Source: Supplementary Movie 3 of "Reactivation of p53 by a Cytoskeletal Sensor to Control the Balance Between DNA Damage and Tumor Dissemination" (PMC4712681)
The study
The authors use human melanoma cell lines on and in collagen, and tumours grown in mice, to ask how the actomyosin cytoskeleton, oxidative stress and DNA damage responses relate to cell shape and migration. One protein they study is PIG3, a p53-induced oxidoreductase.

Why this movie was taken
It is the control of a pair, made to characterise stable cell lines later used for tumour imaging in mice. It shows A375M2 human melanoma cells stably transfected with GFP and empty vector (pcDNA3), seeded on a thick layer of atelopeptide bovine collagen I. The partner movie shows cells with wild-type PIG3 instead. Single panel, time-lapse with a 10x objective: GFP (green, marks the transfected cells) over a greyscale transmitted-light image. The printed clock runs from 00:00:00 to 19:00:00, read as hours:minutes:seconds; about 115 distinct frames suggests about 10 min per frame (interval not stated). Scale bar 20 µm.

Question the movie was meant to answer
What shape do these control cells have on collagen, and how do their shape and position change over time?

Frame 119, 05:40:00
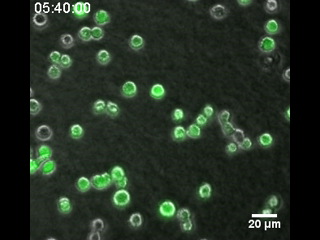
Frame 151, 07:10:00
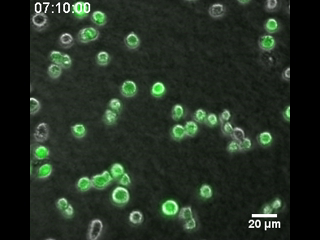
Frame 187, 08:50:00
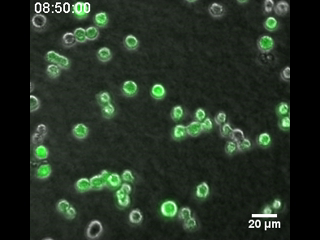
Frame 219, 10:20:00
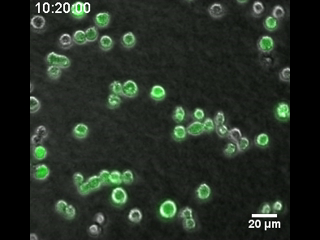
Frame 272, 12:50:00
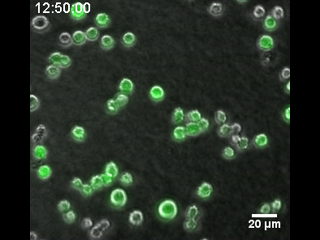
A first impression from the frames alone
Two cells appear to become one, which splits into three bodies and then becomes one again. Seen: two touching cells present at 04:50 are replaced by one large smooth body at 05:00-05:30. It holds until 07:40, three GFP-containing bodies occupy its place around 08:10, they regroup by 09:20-09:50, and one round cell remains from 10:20 to 19:00. Established: in other cultured cells, refused sisters can carry extra centrosomes and attempt multipolar divisions that regress. Inference: sister refusion followed by a failed tripolar division would link all three steps. Alternatives are that the second starting cell slid into the adjacent chain while the other rounded for mitosis, or that one cell lobed extremely. Even without an initial fusion, a three-body split that reverses over about two hours is unusual.

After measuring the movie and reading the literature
Melanoma cells split, then merge back together
A pair of touching melanoma cells on soft collagen became one large round cell, which split three ways and, within about two and a half hours, became one cell again; at least one cell in each of the four culture films also split and later rejoined, which looks like failed cell division.

When an animal cell divides, its daughters stay joined for a while by a thin bridge. If the bridge is not cut, they can flow back into one cell with extra centrosomes, whose next division may go three ways. Is that what this film shows, or only overlap?

The decisive tests cannot be run: the film has no nuclear, membrane or spindle marker, and any division that made the starting pair came before it began. What can be judged is shape, number and neighbours.

On those, the description holds for one cell group. Time runs without gaps. Two bodies, joined by a neck in the first hour, are distinct at 04:50, one teardrop at 05:00 and one circle until 07:40, with both neighbours visible afterwards. The new cell is far larger than either body; GFP roughly adds up, but the same measurement failed on a known division, so it is weak support. Three bodies appear at 08:00-08:10, a three-armed figure at 08:20-08:40, two lobes until 10:00, and one cell from about 10:10 to 19:00.

Rejoining itself is clearest in isolated cells. One in movie 3 splits at 01:50 and is single from 05:00; movies 4 and 1 each show one more, and movie 2 a further clear case. That is at least one in each of four culture films, from both A375P and A375M2 lines. It is a minority outcome where counted: 2 of 9 readable divisions in movie 3, with 7 that did not rejoin and some unreadable. The other films were not counted, so no effect of PIG3 can be claimed or excluded.

A second pair in movie 3, at the lower edge, also became one outline and then three bodies, but these stayed three and part lies out of frame. The complete merge, split and re-merge is therefore 1 case.

The best account is late failure of cytokinesis followed by a regressed three-way division, at about 60%. Overlap at the first step (15%) and extreme blebbing at the second (15%) remain open. Sisterhood, extra centrosomes and soft collagen as cause are untested.

Figure 7 and Supplementary Figure 6, which characterise these cells, show no division or nuclear data, and text searches found none. The nearest work opened, on asbestos-treated cells, already reports daughters rejoining and multipolar products fusing; fibroblasts on soft gels also lose the bridge and fuse. What remains new is only the example in melanoma cells on collagen.

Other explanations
1. One starting body slid under or into a neighbour while the other rounded for mitosis (about 15%). For: 10-min gaps, crowding, bright D moved in the same step. Against: A and D are separate with no extra body by 05:30, the lobe on the left chain existed before 05:00, the merged cell is over twice either body's volume.
2. The three-body stage is extreme blebbing of a dividing or sick cell (about 15%). For: no nuclear marker, uneven lobes; a bright cell in the same film shows an extra bleb during a two-way division. Against: three similar bodies with gaps, a three-armed figure, survival for 9 h.
3. B and C were one two-lobed cell all along (about 20%, overlaps with the best explanation). The early neck fits; 'fusion' would become 'regression of an unfinished division'. The film cannot separate them.
4. Fusion of unrelated cells (about 5%). Nothing favours it over sisters, but sisterhood is untested.
5. Splice or lost time (under 2%): clock and registration are normal.
6. Lobes joining the chain between frames (about 8%). The leftmost chain cell becomes two near 10:00, but at the far end.

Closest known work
Nearest: PMC4891019 (passages opened). Asbestos-treated RPE-1 and LC-HK2 cells: daughters fuse back after hours, multinucleated cells divide into three or four bodies, which fuse again. Same chain; differs in asbestos and cell type. Left as new: an example in untreated A375-derived melanoma cells on collagen.
PMC4571092 (passages opened): fibroblasts on soft gels form a bridge, then fuse (about 23% of mitotic cells binucleated); no three-way division reported in the passages read.
PMC4416800 (passages opened): 3.2% of KMH2 Hodgkin cells re-fuse through a bridge; under 1% only appear to fuse. It cites PMC3870723, which could not be opened.
PMC6721694 (passages opened): after heat shock, cells that fuse or fail cytokinesis divide multipolarly more often; spontaneous fusion 0.2-0.4%.
PMC3741384 (passages opened): fibroblasts in suspension stay joined as lobed cells.
PMC9287415 (passages opened): BRAF V600E causes cytokinesis failure with low RhoA.
PMC3382600 (search summary only): multi-daughter division in confined cells.

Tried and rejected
The word 'often' was dropped after a count by eye, one reader, not blind. Movie 3 divisions with a readable outcome: 9. Rejoined, 2: the reported cell and the isolated 01:50 cell. Not rejoined by 19:00, 7: upper left about 02:40-03:00; centre left 05:00; lower left about 05:00-05:20; centre about 05:20; lower right about 05:40; bright cell 13:40 (two unequal); lower-edge pair (three). Left out as unreadable: left cell 05:10, whose daughters overlap and merge in outline about 09-14 h; right-edge cell, two bodies 08:20-09:40 and one from 09:50 but cut by the frame; top-left bright cell about 16:00, short follow-up.
Splice rejected. First two rim tracers failed and were discarded. The circle fit fails on small daughters and on the irregular cell at 08:20. Cluster GFP totals drift by about 20%, so they prove nothing. Movie 1 box GFP of 56-62k across split and rejoining does not itself prove fusion.

